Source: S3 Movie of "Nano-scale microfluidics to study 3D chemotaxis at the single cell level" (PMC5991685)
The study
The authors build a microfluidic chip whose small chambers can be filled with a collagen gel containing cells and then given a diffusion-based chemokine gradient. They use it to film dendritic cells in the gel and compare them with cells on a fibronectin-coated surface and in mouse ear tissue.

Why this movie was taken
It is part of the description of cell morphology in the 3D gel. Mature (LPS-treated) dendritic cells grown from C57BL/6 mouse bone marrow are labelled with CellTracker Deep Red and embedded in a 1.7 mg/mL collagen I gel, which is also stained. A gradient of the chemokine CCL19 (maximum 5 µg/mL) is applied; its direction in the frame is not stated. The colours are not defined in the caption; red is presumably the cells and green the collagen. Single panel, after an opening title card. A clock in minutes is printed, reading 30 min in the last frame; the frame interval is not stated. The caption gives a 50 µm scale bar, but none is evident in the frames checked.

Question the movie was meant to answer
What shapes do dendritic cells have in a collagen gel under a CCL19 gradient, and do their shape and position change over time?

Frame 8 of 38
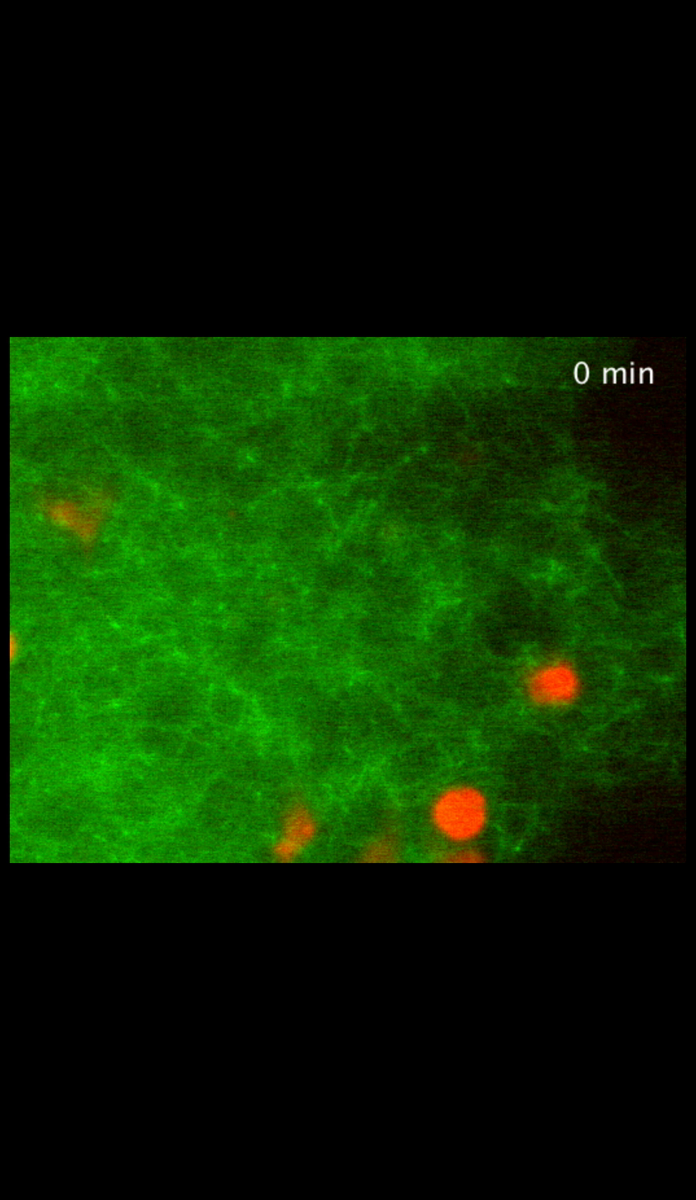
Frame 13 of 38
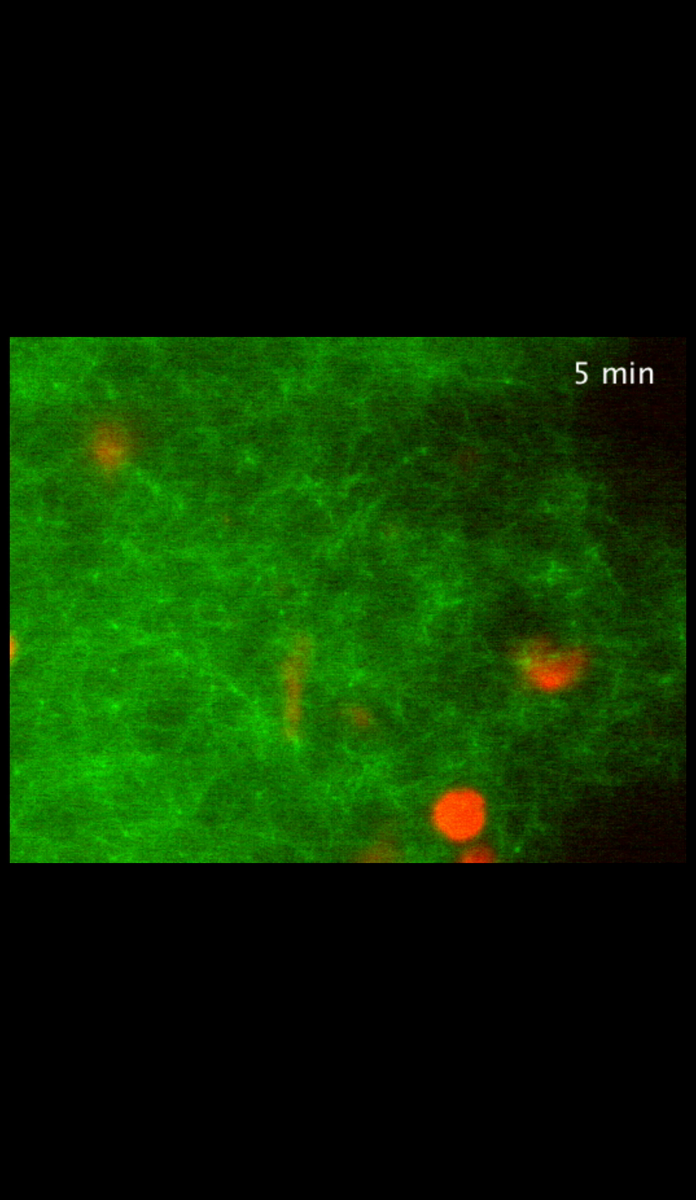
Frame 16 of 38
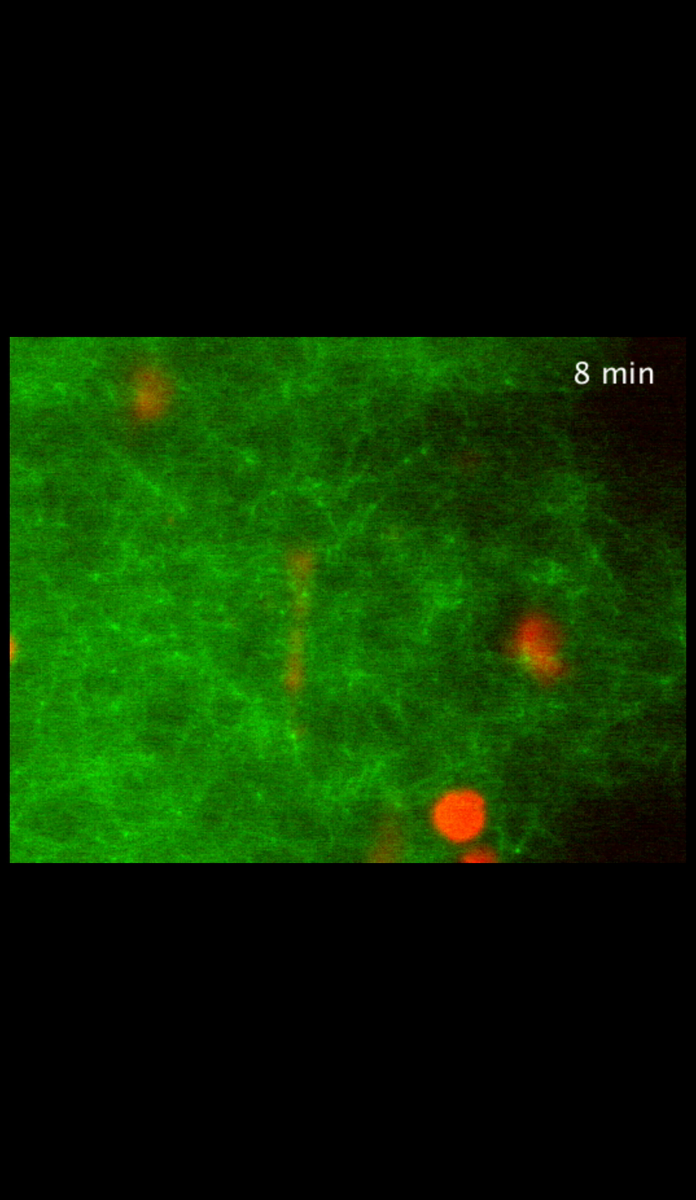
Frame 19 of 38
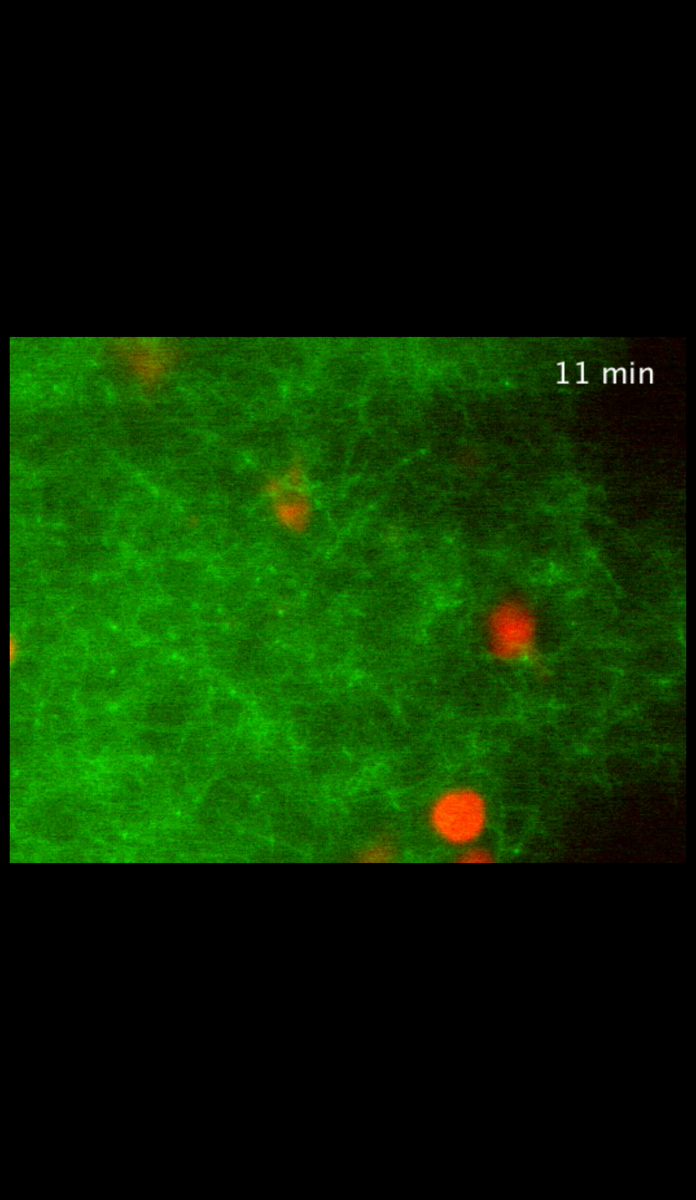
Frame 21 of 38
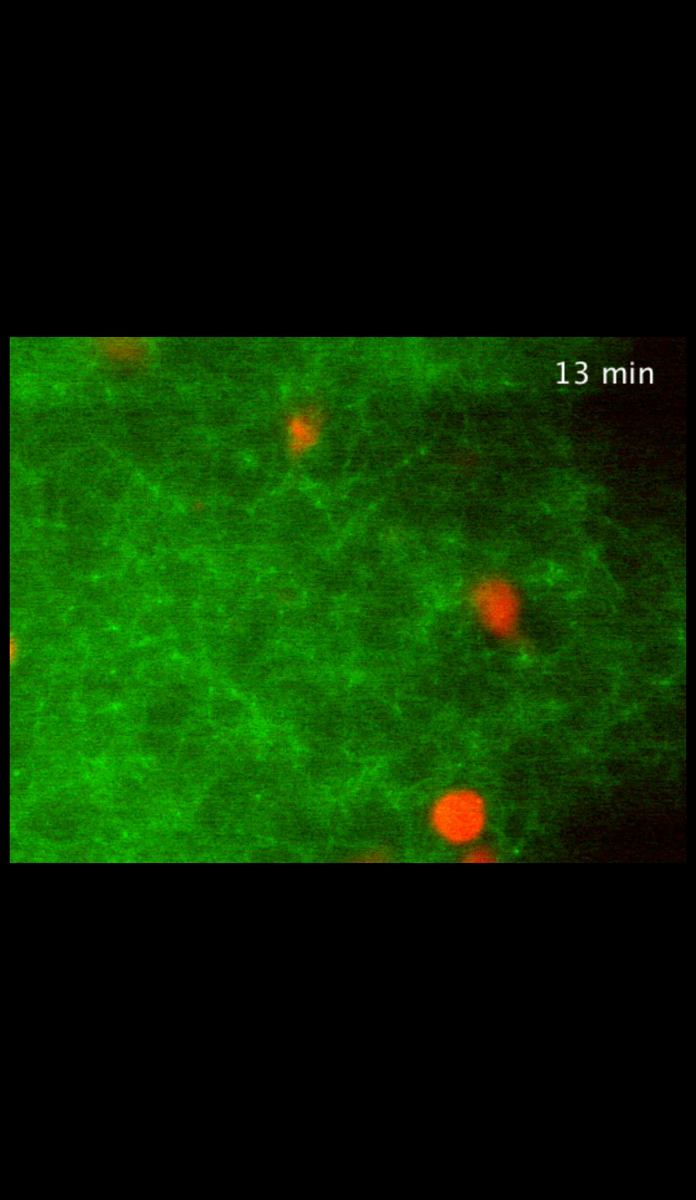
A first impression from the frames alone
The rod's rear stays parked at its own fork until the losing branch is absorbed, then retracts abruptly. Seen: from about 4 to 8 min the rear end hardly moves while the front stretches away. Over 5 to 7 min the side patch moves inward, mostly sideways, and joins the rod near this parked rear. Between 8 and 9 min the rear jumps forward by well over a round-cell diameter. Inference: the cell may be hooked around a fibre like a saddle, so the rear cannot leave until the second branch has been pulled back through. Unresolved branching, not only slow rear contraction, would then cause extreme elongation and stick-slip motion. The notes treat branch retraction and rear retraction as separate steps and do not link them causally. One cycle in one plane cannot establish the order as causal, and the link to the side patch is invisible at 5 min.

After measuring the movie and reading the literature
One immune cell's tail snags, then springs forward
In one of three moving immune cells followed through collagen, the cell forked, its tail stayed at the fork on a bright collagen spot while the unused branch was drawn in, and then the tail sprang forward and the spot faded; what held the tail was not tested.

What cannot be settled comes first. The idea that an unabsorbed branch holds the tail needs volume imaging or branch cutting, neither possible here, and the repeat test within the movie came out at 1 of 3 moving cells.

In that one cell the description holds. A dendritic cell in stained collagen splits its front into two arms at 3 min. One arm lengthens up the frame; the other swings sideways and is drawn back by 6-7 min. The rear does not stop at 4 min but slows and is still from 5 to 8 min, while the front gains 90 px. It then moves 78, 74 and 54 px in successive minutes. Release has begun by 8 min, when a thin thread and faint knob remain at the parked site. The side patch, seemingly loose at 5 min, belongs to the cell: a faint bridge exceeds background, and the rod loses red signal while the patch is apart and regains it on merging.

The collagen channel adds a compact bright spot at the fork, 37-54 grey levels above the cell-free reference at 3-8 min, where 57 cell-free boxes reach at most 18. It sits at the rear tip while the rear is parked and falls when the rear leaves. It is not bleed-through. At 7-8 min its peak lies 7-10 px ahead of its later mean position (sd 2.5), as a pulled and released fibre would, though fibre identity is inferred.

Several measurements go against a special role for the fork. The spot is already present at 2 min, before the fork is seen. A weaker green excess of 18-29 persists inside the cell after it leaves. The right-hand cell has a similar excess before it forms lobes; its rear then creeps and makes one 23-px step, and its collagen feature stays after it leaves. The left cell shows neither pause nor spot. The gel behind the spot shows no consistent displacement. The other two movies cannot test the point.

So the sequence is seen and the cause is open. Hooking around a strand is the leading explanation (40%), ahead of a sticky tail (30%) and a tight pore (20%).

All four figures were opened. Fig 4C appears to be this rod at 8 min, used only to show 'long protrusions'. The nearest paper, PMC7265309, already links branch retraction, entanglement and elongation in dendritic cells. What is left is one timed case with collagen visible.

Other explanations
1. Sticky tail or slow rear contraction, fork incidental (30%). For: the spot predates the fork, and matrix stretch with recoil at adhesion failure is known (PMC6414652). Against: the rear parks at the fork and leaves 1-2 min after absorption; not decisive. 2. Tight pore holding nucleus or body (20%). For: constricted shape at 3 min, spot near the neck. Against: only a thin thread remains at the site at 8 min; no nuclear label. 3. Patch is another cell (about 3%). Against: bridge and signal conservation. 4. Spot is bleed-through, drift or focus (about 3%). Against: green-red slope about 0, drift registered, 57 and 70 control boxes. Lifting of a fibre into focus by the cell would itself be deformation. 5. Spot is stain carried by the cell (about 4%). For: weaker green excess of 18-29 in the moving cell at 9-13 min. Against: the spot moves only a few px at 3-8 min while the front advances more than 100 px, and the later excess is about half as bright and mid-cell.

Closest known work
Nearest: PMC7265309 (opened by passages): CCL19-guided dendritic cells in Y-channels and pillars retract 'loser' protrusions; failed retraction gives entanglement, elongation in collagen and rupture. Same cell type and same link between retraction and elongation. Left as new: one unperturbed cell in collagen with the rear parked at its fork, release timed against branch absorption, and a collagen spot at the parked rear. PMC12757058 (opened by passages): macrophages and endothelial cells on networks elongate across junctions, then snap after losing grip of one; adhesive cells on patterned networks. PMC6414652 (opened by passages): mesenchymal cells stretch fibres, which recoil when rear adhesion fails, also in collagen; no fork described in the passages read. PMC10150694 (opened by passages): neutrophil-like cells resolve split fronts at an obstacle by stretch; channels, no matrix.

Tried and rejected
Separate-cell patch. Red bleed-through. Drift of about 3 px (corrected) and repeated frames (none). A general claim: the three-cell test gave 1 of 3. A collagen spot specific to forking: not supported, since it precedes the fork in the rod and the lobes in the right cell. A consistent traction field: not found. My first statement that no comparable green travels with the cell is narrowed: a weaker mid-cell excess does. My first statement that the right cell has no slow phase or step is also corrected: it has a slow phase and one 23-px step.

